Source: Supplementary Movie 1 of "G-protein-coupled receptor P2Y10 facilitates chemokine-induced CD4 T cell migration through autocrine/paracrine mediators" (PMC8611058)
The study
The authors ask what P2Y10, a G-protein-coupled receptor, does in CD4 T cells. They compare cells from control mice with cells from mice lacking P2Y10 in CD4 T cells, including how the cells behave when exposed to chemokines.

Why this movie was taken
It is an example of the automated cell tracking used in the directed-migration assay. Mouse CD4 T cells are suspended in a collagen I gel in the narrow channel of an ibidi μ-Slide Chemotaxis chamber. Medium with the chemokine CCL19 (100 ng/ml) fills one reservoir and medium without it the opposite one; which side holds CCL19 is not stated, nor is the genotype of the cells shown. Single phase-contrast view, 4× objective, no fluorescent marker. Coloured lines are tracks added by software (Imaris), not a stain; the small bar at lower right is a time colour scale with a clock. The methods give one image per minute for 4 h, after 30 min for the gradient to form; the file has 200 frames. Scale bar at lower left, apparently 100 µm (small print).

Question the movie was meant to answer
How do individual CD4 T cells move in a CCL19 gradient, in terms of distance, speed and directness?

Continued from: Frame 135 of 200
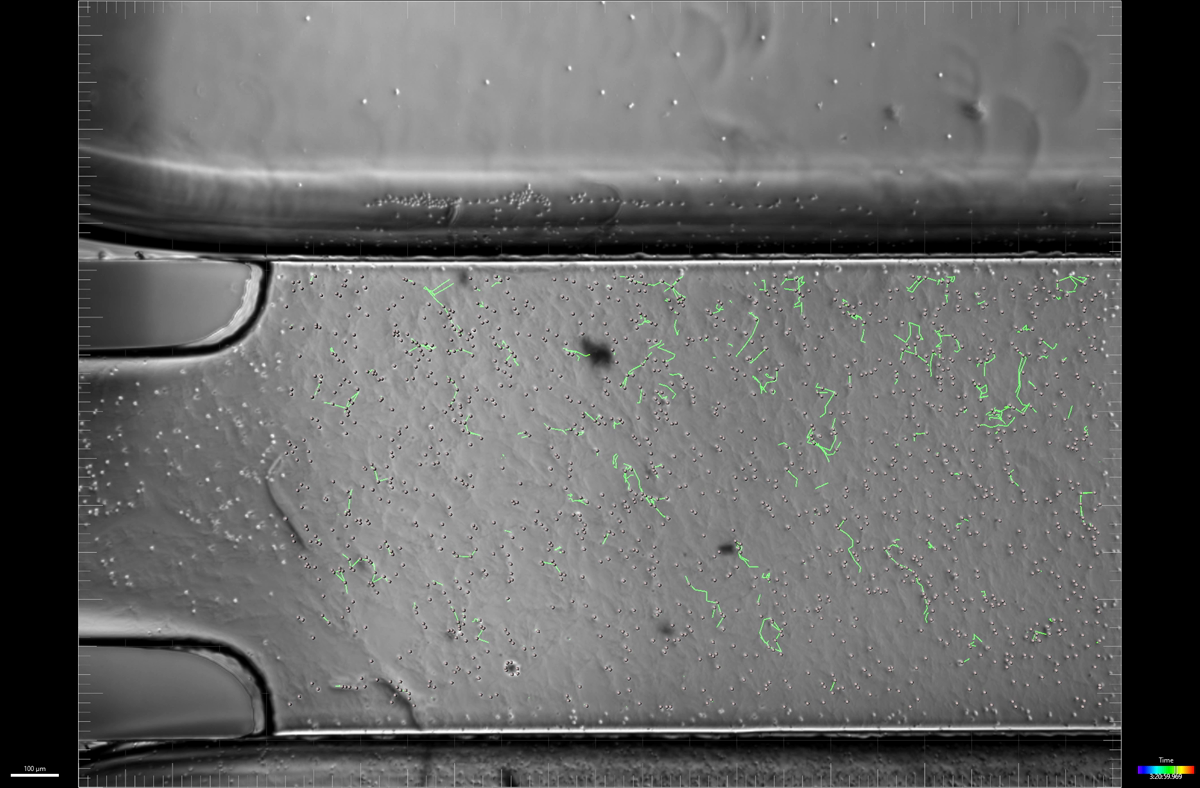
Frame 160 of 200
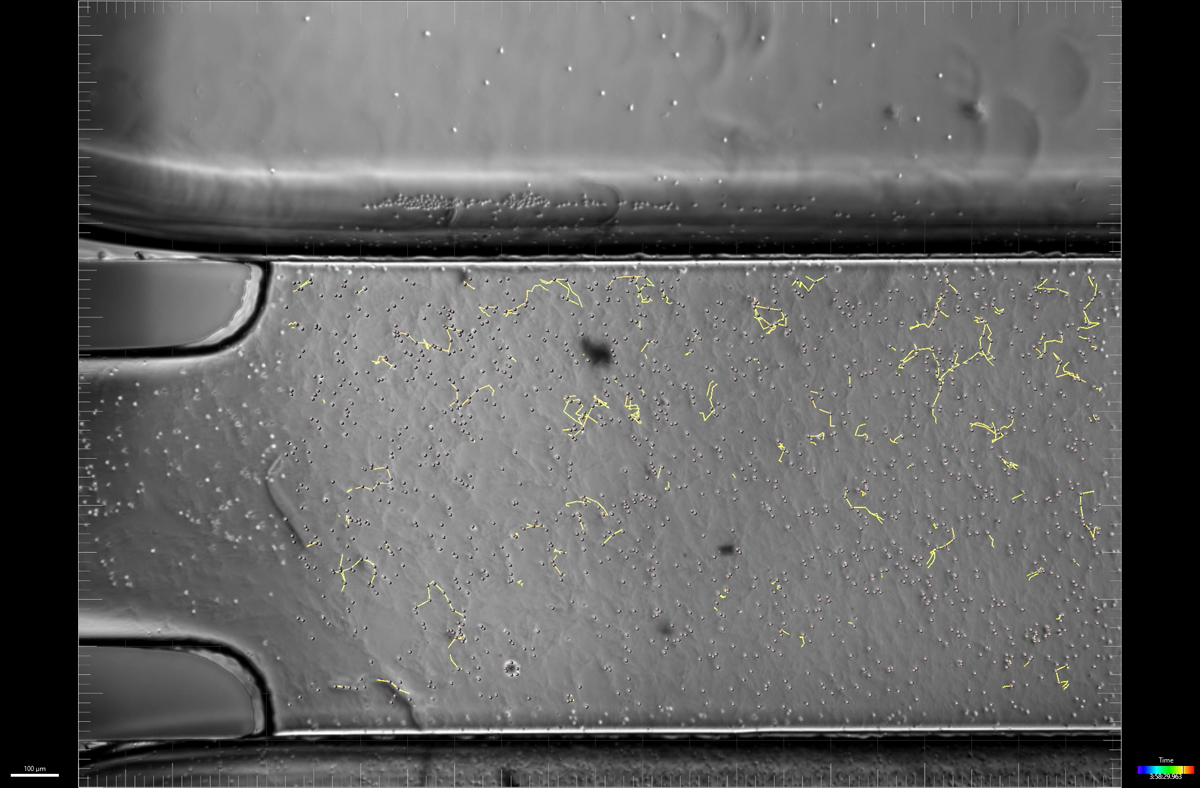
Most CD4 T cells stay put, and those that crawl still do so with a slight lean toward the visible reservoir. Over these 37.5 minutes at least eight in ten positions are unchanged. Recent paths are replaced many times over, most of them in the half nearer that reservoir, but any CCR7-driven bias remains too weak to crowd cells at an edge. One directed crawl stands out beside the dark debris in mid-gel: a close pair of markers, one large cell or two together, passes round the debris and on toward the visible reservoir, about 90 µm net in 12 minutes. At 7 µm per minute this is plausible for T cells; the trace ends where the cell blurs, perhaps by leaving the focal plane. Elsewhere, closed polygons connect neighbouring cells and probably record identity swaps.

In the reservoir, most distant bodies stay put while a few travel toward the gel and others appear. The shoulder row fills its gaps, and sparse bodies beyond its end draw in, so slow transport probably continues. The chamber scarcely moves, so drift cannot explain this.

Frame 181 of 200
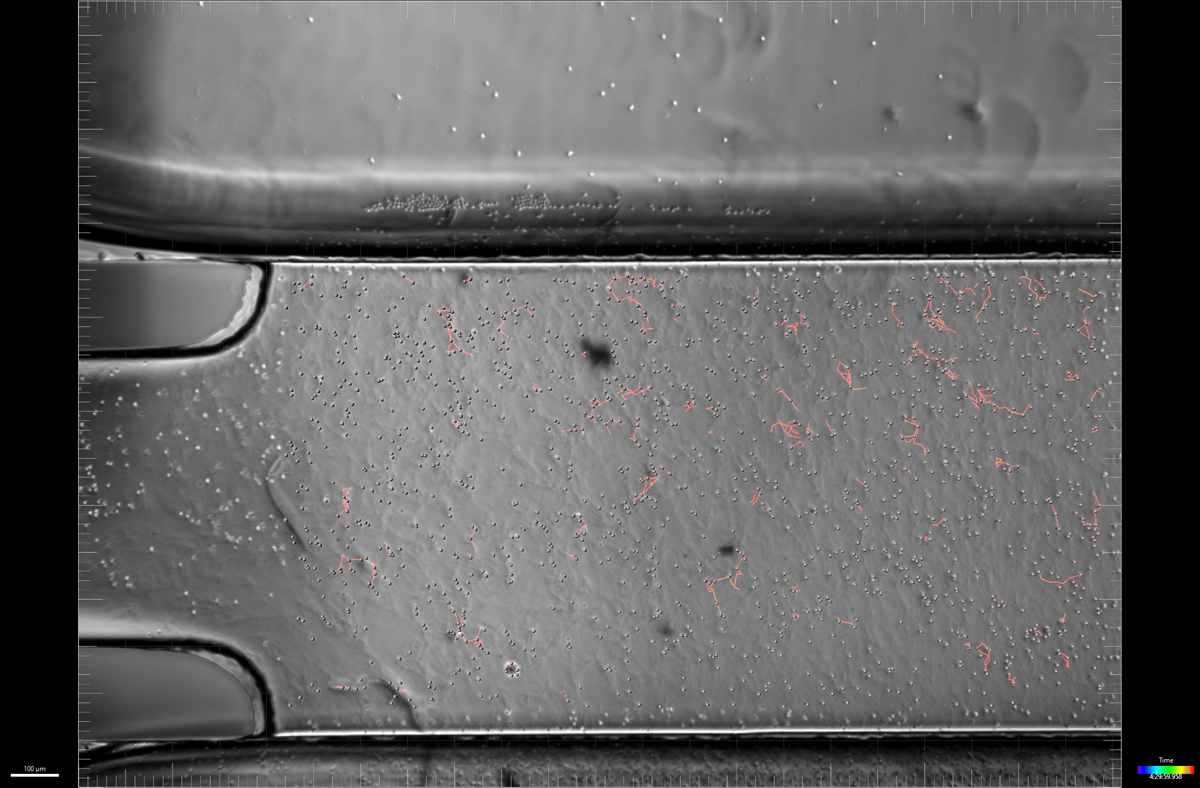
The CD4 T cells in the gel are largely at rest, with only a few wandering locally. The chamber edges hold nearly still over these 31.5 minutes, and nearly eight in ten positions are unchanged. Beside the port-side crease, successive tracks bend and shorten but stay within roughly 50 µm, as expected of turning or confined cells, although identity swaps may contribute. Recent paths remain denser in the half nearer the visible reservoir, where more cells still move. The movers' earlier lean toward that reservoir has become hard to detect, and neither edge clearly gains cells at about 4.5 hours on the clock. CCR7 desensitisation, a changing gradient or ageing cells could each quiet the response; the movie cannot tell them apart.

On the reservoir floor, most older bodies stay put while some travel toward the gel and newcomers appear, consistent with loose cells moving among adherent ones. At the shoulder's foot, sparse bodies beyond the row slide toward it and draw into clumps, while gaps open within it. Slow flow or rolling along the contour fits their common heading, and cell–cell adhesion may hold the clumps together, so this is not clear evidence of chemotaxis.

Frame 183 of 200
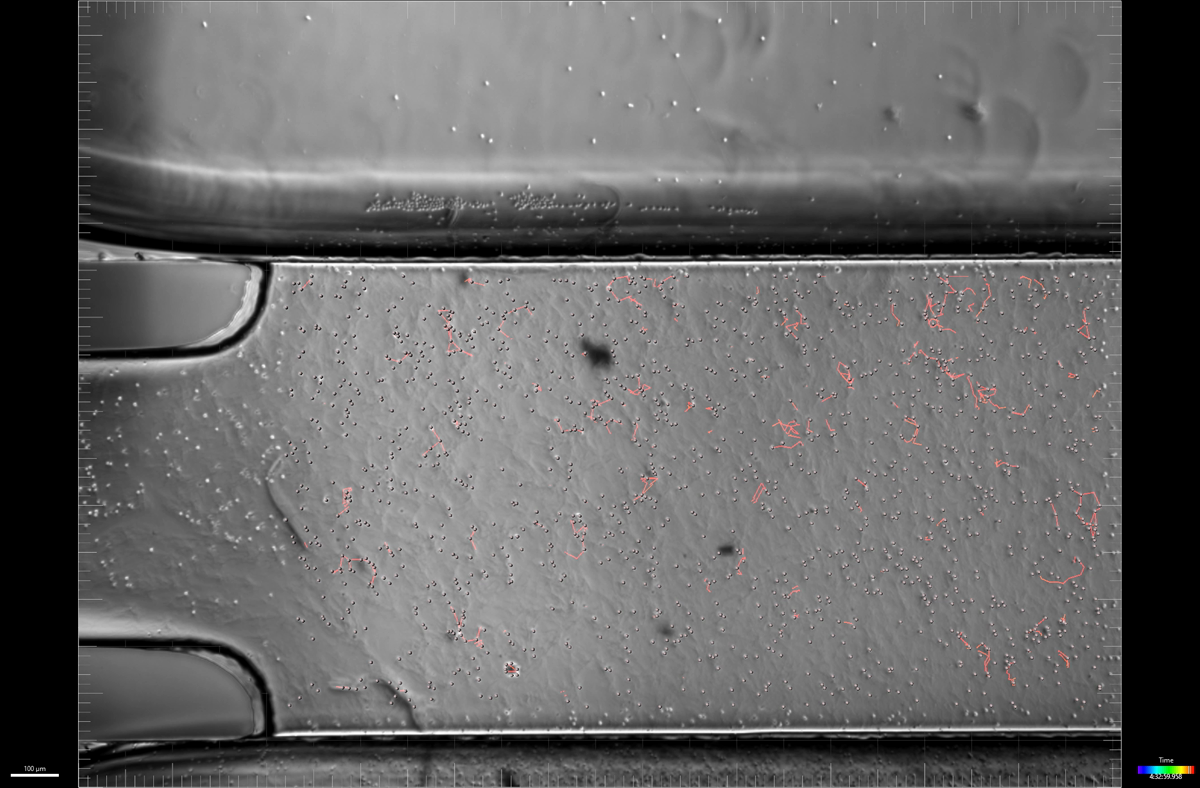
The loose bodies on the reservoir floor are still being carried toward the gel past others that hold fast. Over these three minutes, one probably moves about 100 µm toward the shoulder and another farther along about 120 µm, both at 30 to 40 µm per minute. That is too fast for sustained T cell crawling, while near neighbours stay put, probably adhered. Several bodies already beside the shoulder leave view, most likely onto its slope. At its foot, the sparse chains beyond the row slide about 20 µm toward it, favouring weak flow or settling along the contour, though 7 µm per minute does not exclude crawling.

Within the gel, the CD4 T cells shift only locally, without a common heading. One curved path gains roughly 50 µm, rather fast for one cell, and a branched path appears across the port-side crowd. Both may be linking errors, so neither shows CCR7-guided persistence.

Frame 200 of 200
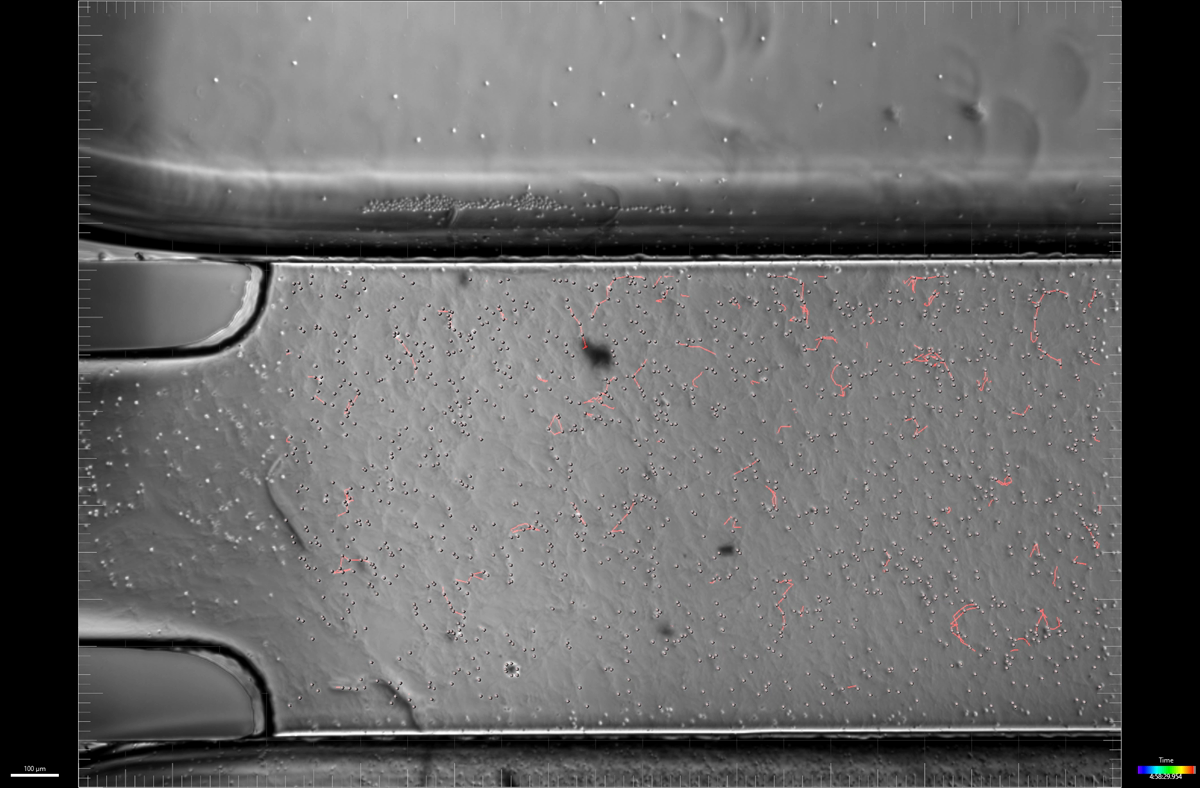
At the end of the recording, the CD4 T cells remain spread through the gel, most of them resting, with neither edge clearly gaining cells after almost five hours on the clock. Over these 25 minutes nearly eight in ten positions are unchanged, and only about one cell in ninety makes a clear step in any 90 seconds. Any CCR7-driven bias among them is too weak to redistribute the population visibly.

A few paths become smooth arcs of roughly 90 to 150 µm, in both halves of the channel, which suggests persistent but curving crawls, perhaps along collagen. They share no heading. One arc in the far half is doubled, by two neighbouring markers moving together at about 7 µm per minute, so it could be two cells on one route or one cell detected twice.

At the shoulder's foot, the sparse bodies move about 170 µm toward the row, again at 7 µm per minute, while its port-side end stays fixed and its gaps close. Slow transport toward a place where bodies stop is likely, though crawling remains possible. With neither genotype nor CCL19 side known, the movie demonstrates the tracking, not P2Y10's role.

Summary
CD4 T cells in collagen sense CCL19 through CCR7. In other work, this receptor drives actin protrusion at the front while myosin II contracts the rear, giving a fast amoeboid crawl; none of this machinery is resolved here. At the start, about 1,700 marked cells lie dispersed through the gel. A minority crawls with frequent turns among many that rest, are trapped or are dead. Clear steps of over 4 µm in 90 s fall about fivefold, from some 90 cells per frame in the first 20 min to under 20 in the last hour. From about 20 min, the moving cells lean slightly toward the visible reservoir, and from about 1 h they are more active in the half nearer it. From 1 h, cell-sized bodies also collect at the foot of that reservoir's shoulder, arriving along the floor toward the gel and off the shoulder away from it, and by 3 to 5 h they form a dense row. Fluid or gravity probably carries most of them. At 4 h 58 min, cells still fill the gel without clear crowding at either edge.

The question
The movie answers this partly. Cells that can be followed mostly crawl at about 2 to 4 µm per minute, with the clearest long paths at about 7 (frames 137 and 200). Directedness is weak but present: from frame 15 on, of the clear steps running mainly along the gradient axis, about 59% point toward the visible reservoir, with almost no preference along the channel. This is a biased random walk, as reported for human T cells in a CCL19 gradient (PMC8033042), and would be chemotaxis if CCL19 lies on that side. Absolute distances are rough: displayed tracks often link neighbours, and the chamber drifts about 40 µm along the gradient axis, some 24 of them in the first 21 min (frames 1 and 15). The clock advances 1.5 min per frame, not the stated one minute. Tracking also stops short of the gel edge. Without the CCL19 side, genotype or a CCL19-free control, neither chemotaxis nor P2Y10's role can be judged.

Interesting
1. Cell-sized bodies accumulate outside the gel, from almost none on the floor at 21 min to a dense row by the end. Floor bodies travel toward the gel at 20 to 40 µm per minute and are never seen going outward, others come off the shoulder from the gel side, and most then slide along the foot toward the filling port. I am confident of this convergence but unsure how many once left the gel, since some lay on the shoulder at the start. Dye-labelled cells, inert beads, imaging of both reservoirs and swapped CCL19 sides would test this.

2. The cells quiet down. Untracked cells near the filling port do so too, so this is not just track filtering, and I am confident of it. T cells may slow as CCR7 desensitises, the gradient changes or cells die; the cause is open. A viability dye, surface CCR7 measurements and a CCL19-free channel would help.

3. Cells nearer the visible reservoir are more active per cell, although density differs by only 10 to 20%. If CCL19 enters there, chemokinesis would explain it; oxygen or nutrient differences could too, and my confidence in the cause is low. Swapping the CCL19 side, or adding CCL19 to both, would separate these.

